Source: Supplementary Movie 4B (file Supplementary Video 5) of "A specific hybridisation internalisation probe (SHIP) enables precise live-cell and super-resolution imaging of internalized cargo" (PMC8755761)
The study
The authors adapt to microscopy an assay that labels a ligand with a fluorescent single-stranded DNA probe, then adds a complementary quencher DNA designed to darken probe still outside the cell. They use mouse A20 D1.3 B lymphoma cells and anti-IgM antibody as a surrogate antigen binding the B cell receptor.

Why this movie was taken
It follows antigen with endosomal markers in a living cell at a late stage. Left, cyan: GFP-Rab5 (early endosomes). Middle, yellow: RFP-Rab7 (late endosomes). Right, magenta: ATTO-FIP-IgM (labelled antigen). Cells sat on fibronectin, were labelled on ice and warmed to 37°C. Quencher was added during recording; its exact time is not given. Spinning disk confocal, one slice, a frame every 5 s. The clock (min:s after triggering endocytosis) runs 20:00 to 25:50. Scale bar 5 µm.

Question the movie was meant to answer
Where is the antigen signal relative to the Rab5 and Rab7 signals, before and after quencher is added?

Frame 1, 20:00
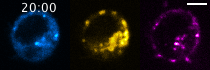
This B cell is sorting captured antigen inward, with some still at its surface 20 minutes after uptake was triggered. Anti-IgM crosslinks B cell receptors, and in B cells generally the receptor-antigen complexes are endocytosed, pass through Rab5 early endosomes, and reach Rab7 late endosomes, where antigen is processed for loading onto MHC class II. Rab5 and Rab7 are GTPases that cycle between cytosol and membrane, so GFP-Rab5 shows both a diffuse pool and concentrated endosomal spots. Both Rabs are excluded from the large nucleus, which pushes the cytoplasm to one side.

There, Rab7 compartments crowd into a dense cluster, probably around the microtubule-organising centre; the close-up resolves lobes and darker gaps, suggesting packed vesicles, with a few separate ones around the periphery. Antigen still outlines the plasma membrane, with bright patches, and also fills a group of spots beside the nucleus. The brightest of these matches a Rab5 spot, while others lie along the edge of the Rab7 cluster or partly overlap it, so antigen probably occupies several stages. Matching position in one slice does not prove a shared compartment.

Peripheral antigen could be surface-bound or just beneath the membrane. Quencher should separate these by darkening only exposed probe; the persisting rim suggests it has not yet acted.

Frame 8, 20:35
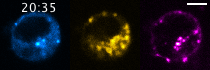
The cell keeps remodelling its endosomes, and some antigen travels with Rab5. The bright peripheral antigen spot on the cytoplasm-rich side and a Rab5 spot shift about 1.5 µm along the cell edge together, staying matched, while a second Rab5 spot without antigen separates from them by 20:15. Shared movement is stronger evidence than one overlap, so this antigen is probably in an early endosome just beneath the membrane rather than on the surface. Beside the nucleus, the brightest antigen and Rab5 spots still coincide, and a second matched pair is now clear next to them.

The Rab7 cluster loosens into more separate compartments. One comes into view within seconds as a ring about 1 µm across, as expected for Rab7 on the limiting membrane of an enlarged late endosome. It may have moved into the slice rather than formed there. A modest antigen spot overlies this ring at 20:15–20:20 with no comparable Rab5 spot, a possible late-stage cargo, but no antigen is centred on it by 20:25 and so small a lumen cannot be resolved.

From about 20:25, antigen spots line up between the perinuclear group and the cell edge, possibly along a microtubule. The antigen rim persists, so there is still no sign of quenching.

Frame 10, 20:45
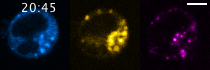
The quencher has almost certainly reached the cell and is darkening antigen still exposed at the surface. The antigen rim is intact at 20:40, then loses about 60% of its signal by 20:45, while Rab5 and Rab7 along the same edge stay level. That is too abrupt for ordinary bleaching or endocytosis, and a focus change should have dimmed the other markers too. Probe inside sealed endosomes should be shielded, and the perinuclear antigen spots do persist, though about a quarter dimmer.

In that same step the cell shifts, a second dark region opens in the Rab5 cytoplasm (probably a nuclear lobe or large vacuole), and scattered Rab7 beside the main cluster disappears. Adding quencher may have nudged the cell into a different slice, so these are probably not trafficking events, and the slice change could explain some of the perinuclear dimming.

A large antigen patch near the cell edge is bright and coincides with a Rab5 spot, suggesting that it is protected in early endosomes. Another antigen spot nearly overlaps a bright Rab7 compartment, while the brightest perinuclear one sits just outside the Rab7 cluster. The earlier peripheral Rab5-antigen pair can't be followed securely across the jump.

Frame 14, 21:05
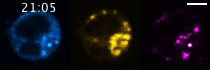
The quencher's effect is holding while protected antigen continues to be sorted inside. The antigen rim remains faint for another 20 seconds as internal spots sharpen and brighten, so defocus alone is a poor explanation for its loss.

By 20:55 antigen forms two close matches with Rab5 on the cytoplasm-rich side. In the brighter one a Rab5 spot was already present at 20:45–20:50 with little antigen; at 20:55 antigen appears on it and its Rab5 more than doubles. An early endosome may have received cargo, perhaps by fusing with a loaded one, or a loaded one may have moved into the slice; the pair then stays matched through 21:05. It sits in a gap of the Rab7 cluster, showing that antigen close to late endosomes can still be in a Rab5 compartment. Nearer the edge, another pair tightly matched at 20:50 loses its antigen by 21:00 while Rab5 stays. The lower antigen patch lies between a Rab5 spot and a Rab7 lobe, partly overlapping both, which could reflect Rab5-to-Rab7 maturation or merely close packing.

Another diffuse patch at the cell edge condenses into a bright spot beside peripheral Rab7 but without a distinct Rab5 spot. Its persistence suggests internalised antigen, although incomplete quenching of clustered surface probe remains possible. Rab7 lobes rearrange around the gap; fusion cannot be resolved.

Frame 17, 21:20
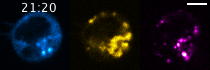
Antigen and Rab5 part company in one place and join in others, which shows how briefly a given early endosome holds its cargo in this slice. The bright antigen spot in the Rab7 gap vanishes by 21:10 while a Rab5 spot remains nearby, later brightening with only antigen haze around it. In that same step the lower antigen patch becomes brighter and compact. The cargo may have moved there at motor-like speed, or left the slice; loss to quencher is less likely for a sealed endosome.

The lower antigen then stays close to a Rab5 spot through 21:20, slightly offset and also touching a Rab7 lobe, so it could be maturing. Just outside the Rab7 cluster, a perinuclear antigen spot gains a discrete, closely matched Rab5 spot by 21:15, favouring an early endosome.

The Rab7 gap opens toward the cell edge, and faint Rab7 compartments appear between the cluster and the smaller dark region, which shrinks, so some focal drift is probable. The antigen rim stays dim.

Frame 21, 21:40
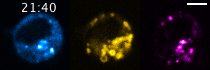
Antigen is again held tightly with Rab5, and the late endosomes spread into separate compartments. The Rab5 spot by the Rab7 gap, which at 21:20 had only antigen haze, gains a compact antigen spot by 21:25. The pair stays matched through 21:40, so this is probably a cargo-loaded early endosome, though loading, fusion and movement into the slice look alike here. Beside the nucleus, two more Rab5 and antigen pairs remain matched as Rab5 brightens.

The lower antigen patch goes the other way: its Rab5 spot weakens from 21:25, then the antigen dims and spreads beside and partly over a Rab7 compartment. This would fit Rab5-to-Rab7 maturation, but the patch may also be leaving focus.

Rab7 lobes separate into rounded compartments, two of them ring-shaped by 21:40, supporting Rab7 on limiting membranes. A modest antigen spot now lies directly over the brighter ring with no Rab5 spot there, a candidate for cargo that has reached a late endosome; the fainter ring shows no clear filling. That fainter ring emerges from blur while the smaller dark region disappears, so focal drift probably contributes. The rim remains quenched; a new peripheral antigen spot lacks a distinct Rab5 match.

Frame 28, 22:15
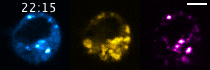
Protected antigen is now held by both stages of the pathway: most bright spots stay with Rab5, while one has probably moved on to Rab7. The pair in the Rab7 gap brightens in antigen by 21:45 and stays matched through 22:15, as do the two perinuclear pairs, so these early endosomes hold cargo for at least half a minute. The antigen spot over the brighter Rab7 ring stays on it through 21:55 without a Rab5 spot of its own, the best late-stage candidate so far. The lower antigen patch condenses again around 22:00 between a Rab7 lobe and a weak Rab5 spot, each about half a micrometre away, so its stage remains open.

The peripheral antigen spot that lacked Rab5 dims, then brightens from 22:05 as Rab5 brightens with it, giving a tight match by 22:15. A weak Rab7 spot joins them from 22:10, so this may be a mixed compartment. It is probably internalised, though marker recruitment and movement into the slice look alike.

The brighter Rab7 ring presses against its neighbour by 21:50, but lobes remain, so docking is as likely as fusion. A Rab7 compartment about 2 µm wide emerges from haze at the opposite edge between 22:00 and 22:15, probably entering focus, with little antigen inside.

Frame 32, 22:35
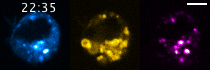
Late endosomes rearrange within seconds while antigen stays mostly outside the visible lumens. An enlarged Rab7 compartment, about 1.7 µm across, resolves as a ring joined to a column of Rab7 lobes by 22:20. By 22:30 a bright lobe replaces one flank of it, and at 22:35 only a compact patch remains, separate from the column. Separation of tethered endosomes or movement through the slice would both explain this. The large compartment at the opposite edge also proves to be a ring, with antigen beside it.

The gap pair and upper perinuclear pair keep antigen with Rab5. The peripheral pair parts: Rab5 fades by 22:30, then antigen moves about 1 µm inward in 5 s, plausibly motor-driven. Antigen at the cytoplasm-rich edge condenses by 22:25 where Rab5 and peripheral Rab7 overlap. By 22:35 it lies about 0.8 µm from the Rab7 peak but within 0.5 µm of Rab5, so an early endosome packed against a late one is the likelier reading.

The lower antigen patch blurs, then sharpens by 22:35 with a closely matched Rab5 spot; focus changes may explain much of its history.

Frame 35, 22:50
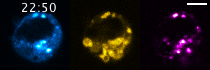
Antigen carriers near the surface are moving both ways, so the inward shift I noted at 22:35 was not a committed trip toward the cell centre. By 22:40 antigen is back near the edge as a cluster alongside a brightening Rab5 spot. A smaller antigen spot beside it then moves about 1.5 µm along the rim between 22:45 and 22:50, plausibly motor-driven if it is the same carrier. Both spots end matched to Rab5, but Rab7 also gathers in this thin cytoplasm between nucleus and membrane, so they may be transitional endosomes or separate ones packed together.

At the cytoplasm-rich edge, a Rab7 ring sharpens by 22:45 around a hole in the cytosolic Rab5 signal, confirming a vesicle lumen that excludes cytosol. Antigen does not fill it, but a new antigen spot sits on an adjoining Rab7 lobe without distinct Rab5, a candidate late-stage cargo. The neighbouring Rab5-antigen pair fades, possibly leaving focus. The gap pair stays matched as its antigen dims.

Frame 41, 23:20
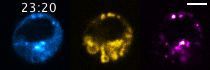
The late endosomal compartment is resolving into large vesicles, while most antigen stays with Rab5. Between 23:00 and 23:05 a Rab7 structure about 3 µm across emerges from haze as a ring beside an older compartment. A bright bar at their contact probably marks overlapping membranes or a tether; gradual emergence suggests that it entered focus rather than newly fused. Around 23:15 the Rab7 column runs along the smaller ring, but the lumen stays separate, so there is docking without visible fusion. Neither lumen fills with antigen.

In the thin cytoplasm beyond the nucleus, Rab7 separates into discrete spots, two of which align with the two Rab5-antigen spots. This strengthens the case for transitional endosomes carrying both Rabs, though close packing remains possible.

The perinuclear pairs persist. The gap pair fades; a matched pair appears about 2 µm nearer the edge at 23:15 and is lost by 23:20, either the same endosome moving or another crossing the slice.

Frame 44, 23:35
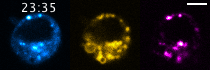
A mobile antigen carrier in the thin cytoplasm beyond the nucleus clearly keeps its Rab5 and may carry Rab7 as well. The larger antigen spot slides about 1.5 µm along the membrane between 23:20 and 23:30, far more than the cell itself shifts, and edges back only about 0.3 µm at 23:35. Rab5 goes with it, running ahead at 23:30 as the antigen stretches and closing up again at 23:35, so more than one vesicle may be moving. A Rab7 spot lies within about 0.3 µm until 23:25, then weakens and lags at 23:30, partly recovering at 23:35. Three signals together would fit a transitional endosome, but the row of other Rab7 spots along this membrane makes chance overlap a real alternative. Rapid sliding suggests motors or a loose tether.

On the cytoplasm-rich side, two antigen patches brighten by 23:35. One gains a matched Rab5 spot beside a Rab7 lobe; the other lies against the Rab7 column without distinct Rab5, a candidate late-stage cargo. Both emerge from haze, so entry into focus is likely. Near the large Rab7 ring, a single Rab5-antigen spot becomes two matched spots, by splitting or arrival. The perinuclear pairs persist, and the ring lumens still show no clear antigen filling.

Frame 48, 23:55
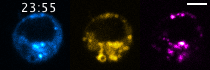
Antigen and Rab5 stay together on a carrier that shuttles along the membrane, so early endosomes are holding their cargo here. In the thin cytoplasm beyond the nucleus, the larger antigen spot slides about 0.8 µm further along the membrane by 23:40, then returns about 1.7 µm by 23:55, with a Rab5 spot within about 0.35 µm throughout. Rab5 dims abruptly between 23:40 and 23:45, but only to about its 23:20 level, while Rab7 at the carrier drops to about half its 23:20 signal. That is not the pattern expected of Rab5-to-Rab7 maturation. In the same 5 s the Rab5 spots near the large Rab7 ring vanish and the ring collapses to haze, so a change of slice probably explains part of the dimming.

From 23:45, small antigen spots without distinct Rab5 string out beside the nucleus toward the perinuclear group, possibly along a microtubule, though individual carriers cannot be followed.

Near the small Rab7 ring, antigen condenses by 23:45, a matched Rab5 spot brightens by 23:50, and a Rab7 lobe overlaps both by 23:55: another candidate transitional endosome. Antigen also overlies the top of the Rab7 column at 23:55 without a Rab5 spot. The ring remains joined to the column by a stalk, its lumen still without clear antigen. The brightest perinuclear antigen keeps its Rab5.

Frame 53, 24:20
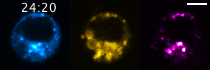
Late endosomes keep repacking while antigen lies beside or over them without visibly filling them. The small Rab7 ring's lumen, and its matching hole in cytosolic Rab5, narrow together and are gone by 24:15, leaving an elongated Rab7 lobe. That steady closure could be the vesicle sliding out of the slice or shrinking as it tubulates. The neighbouring Rab5-antigen pair is lost from both channels at 24:05, favouring a shift in depth over Rab5 release. Antigen over the top of the Rab7 column stays bright with little or no Rab5 until 24:10, then a Rab5 spot sharpens on it by 24:20, so this was not secure late-stage cargo.

Beside the nucleus, a small antigen spot from the string gains a Rab5 spot by 24:15, nestled between two rounded Rab7 compartments. So at least one apparently Rab5-free carrier probably is, or becomes, early endosomal.

A Rab7 vesicle at the cell edge moves roughly 2 µm toward the main cluster by 24:10, plausibly dynein-driven, but antigen does not clearly follow. Another antigen spot brightens within the Rab7 cluster without an obvious Rab5 match, a candidate late-stage cargo.

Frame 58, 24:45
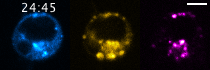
Late endosomes condense into compact, separate bodies, and one small Rab7 compartment now looks antigen-loaded. The elongated Rab7 lobe at the cytoplasm-rich edge rounds up by 24:35, and two neighbours also compact by 24:45. Tubule retraction, membrane fission or entry into focus could each do this. Beside the nucleus, an antigen spot stays within about 0.35 µm of a small Rab7 compartment from 24:25 through 24:45 with almost no Rab5, my best candidate for late-stage cargo.

Another antigen spot appears by 24:35 with a brightening Rab5 spot at the broad lower Rab7 body. By 24:45 it lies over that body, about 0.25 µm from its Rab7 peak, with Rab5 some 0.7 µm to one side, so a cargo handover or two packed endosomes are both possible. In the thin cytoplasm beyond the nucleus, antigen and Rab5 are both weak at 24:25–24:30, then condense together by 24:40, more like a carrier returning to the slice than marker exchange.

A hole about 3 µm wide opens in cytosolic Rab5 by 24:30 as Rab7 fades there. With no clear Rab7 rim or antigen filling, it could be a vacuole or nuclear lobe, and focal drift probably contributes.

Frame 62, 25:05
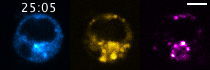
A new antigen load is gathering against late endosomes as Rab7 vesicles round up and line up around it. An antigen spot brightens by 24:55 between a small Rab7 lobe and the larger Rab7 body at the cell edge, and stays there through 25:05 without a distinct Rab5 spot. It lies nearly 1 µm from either peak rather than filling one, so it could be docked late-stage cargo or a carrier packed between them.

Over the broad lower Rab7 body, antigen, Rab5 and Rab7 lie within about half a micrometre of each other at 24:50–24:55. Antigen then spreads to haze by 25:00 while a weaker Rab5 spot remains, either cargo leaving or an endosome shifting in depth. The Rab7 body becomes compact and round, about 1.6 µm across, as its neighbour toward the opposite side fades. Beside the nucleus, the small Rab7 compartment keeps its antigen spot without Rab5.

Antigen spots now encircle a region about 4 µm wide, but Rab7 bodies and cytosolic Rab5 occupy its interior, so this is probably a group of carriers around late endosomes rather than one antigen-lined vesicle. The brightest perinuclear antigen overlies the Rab7 cluster, whereas the strongest Rab5 matches a dimmer neighbour.

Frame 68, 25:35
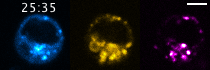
A large late endosome resolves beside the Rab7 cluster, and its lumen holds little antigen. A Rab7 ring about 2.5 µm across emerges from haze between 25:20 and 25:30 in the inner part of the wide hole in cytosolic Rab5. As it sharpens, the outer part of that hole fills with cytosolic Rab5 again, so the slice is probably moving through the cell. The remaining hole fits the vesicle's lumen, but the earlier, wider one need not have been the same structure.

The lower antigen haze condenses by 25:25 with a brightening Rab5 spot and stays matched. That makes a depth change likelier than cargo loss at 25:00. Its neighbour also gains a clear Rab5 spot by 25:30, and a weak Rab7 peak coincides with both, so it could be a transitional endosome or an early one lying within the Rab7 cluster. The antigen I saw gathering against late endosomes breaks into several spots around and partly over a Rab7 lobe, either by dispersing or as packed carriers come into focus.

Near the membrane, two antigen spots match Rab5, probably early endosomes.

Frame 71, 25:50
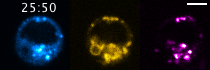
Some antigen now seems to move with a late endosome, though not free of Rab5. The antigen patch over the lower Rab7 lobe slides roughly 1–1.5 µm toward the main Rab7 cluster between 25:35 and 25:50, and the lobe moves about 1 µm with it, ending within 0.25 µm of the antigen. A weaker Rab5 spot keeps pace about half a micrometre away, so this could be a transitional endosome or early and late vesicles packed together. The neighbouring Rab5-antigen pair also shifts, less far, in the same direction, so local cytoplasmic flow could carry separate vesicles. That pair stays matched as both signals brighten, so early endosomes still hold cargo.

In the thin cytoplasm beyond the nucleus, a second bright antigen spot and matched Rab5 spot appear by 25:50 along a row of Rab7. A Rab7 spot was there by 25:45, consistent with a carrier docking or entering focus at a mixed endosomal site.

The large Rab7 ring sharpens around its Rab5-free hole, still without clear antigen, and most of the cell's rim stays quenched.

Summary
B cells take in antigen through their receptors, and cargo generally passes from Rab5 early endosomes to Rab7 late endosomes. At 20:00 this cell still carries antigen around its surface while internal antigen gathers beside the nucleus, near a dense Rab7 cluster. Between 20:40 and 20:45 the rim loses about 60% of its antigen signal and stays faint, while Rab5 and Rab7 along the same edge hold level, as expected if quencher darkened exposed probe. The cell or slice shifts in the same step, but that alone would not dim only the antigen. Internal antigen persists, and bright spots repeatedly match Rab5 through 25:50, showing that early endosomes still hold cargo late in the recording. Late endosomes rearrange throughout, resolving as lobes, compact bodies and rings (clear at 22:50 and 25:50), but much of this could be movement through the slice. From 23:20 to 23:55 an antigen carrier shuttles 1–2 µm along the thin cytoplasm beyond the nucleus and keeps its Rab5; Rab7 accompanies it at first, then weakens, so a transitional endosome is possible. The best late-stage candidates are antigen spots on a Rab7 ring (21:40–21:55) and on a small Rab7 compartment (24:25–25:05), both without distinct Rab5. Complete handover from Rab5 to Rab7 was never followed securely.

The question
The movie answers this largely for the surface and partly for the inside. Before quenching (20:00), antigen lies at the surface and in internal spots; the brightest perinuclear spot matches Rab5, while others border or partly overlap Rab7. Afterwards the rim is dim, and about 56% of bright antigen spots lie within 0.4 µm of a Rab5 spot (about 43% before), against about 5% for positions shifted nearby. About 26% lie as close to a Rab7 peak (about 18% before), also above the shifted positions (4–9%); some spots match both, and about a third match neither. The same carriers are counted in many frames, and Rab7 peaks merge in the cluster, so these are rough guides. Some antigen overlies Rab7 without distinct Rab5 (21:40–21:55, 24:25–25:05), but it does not visibly fill the large Rab7 rings. Loss of surface signal is the clearest result. Rab7 residence is uncertain because a single slice cannot separate shared membranes from packed vesicles, and focus changes mimic gain or loss of a marker.

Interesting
First, large Rab7 vesicles have antigen-poor lumens (22:50, 25:50), though a small ring carries an antigen spot (21:40–21:55). Cargo may stay on limiting membranes, arrive later, or lose fluorescence there; Rab7 overexpression might also enlarge vesicles. I am confident about the weak lumen signal, not its cause. Volumetric super-resolution imaging, endogenous Rab7 tagging and a degradation-resistant antigen label would help.

Second, thin cytoplasm beyond the nucleus, far from the main cluster, gathers protected antigen with Rab5 and Rab7 (22:50, 25:50; less of both at 24:20). This could be a second sorting site. I am moderately confident of its recurrence, less so of its function. Fast 3D tracking, with microtubules labelled and then depolymerised, could test whether carriers are delivered or held there.

Third, Rab5 remains with antigen more than 25 minutes after triggering. This could reflect slow maturation, continued uptake or GFP-Rab5 overexpression. The association is fairly secure, the explanation is not. Pulse-chase of a second antigen colour in cells with endogenously tagged Rab5 would separate these.

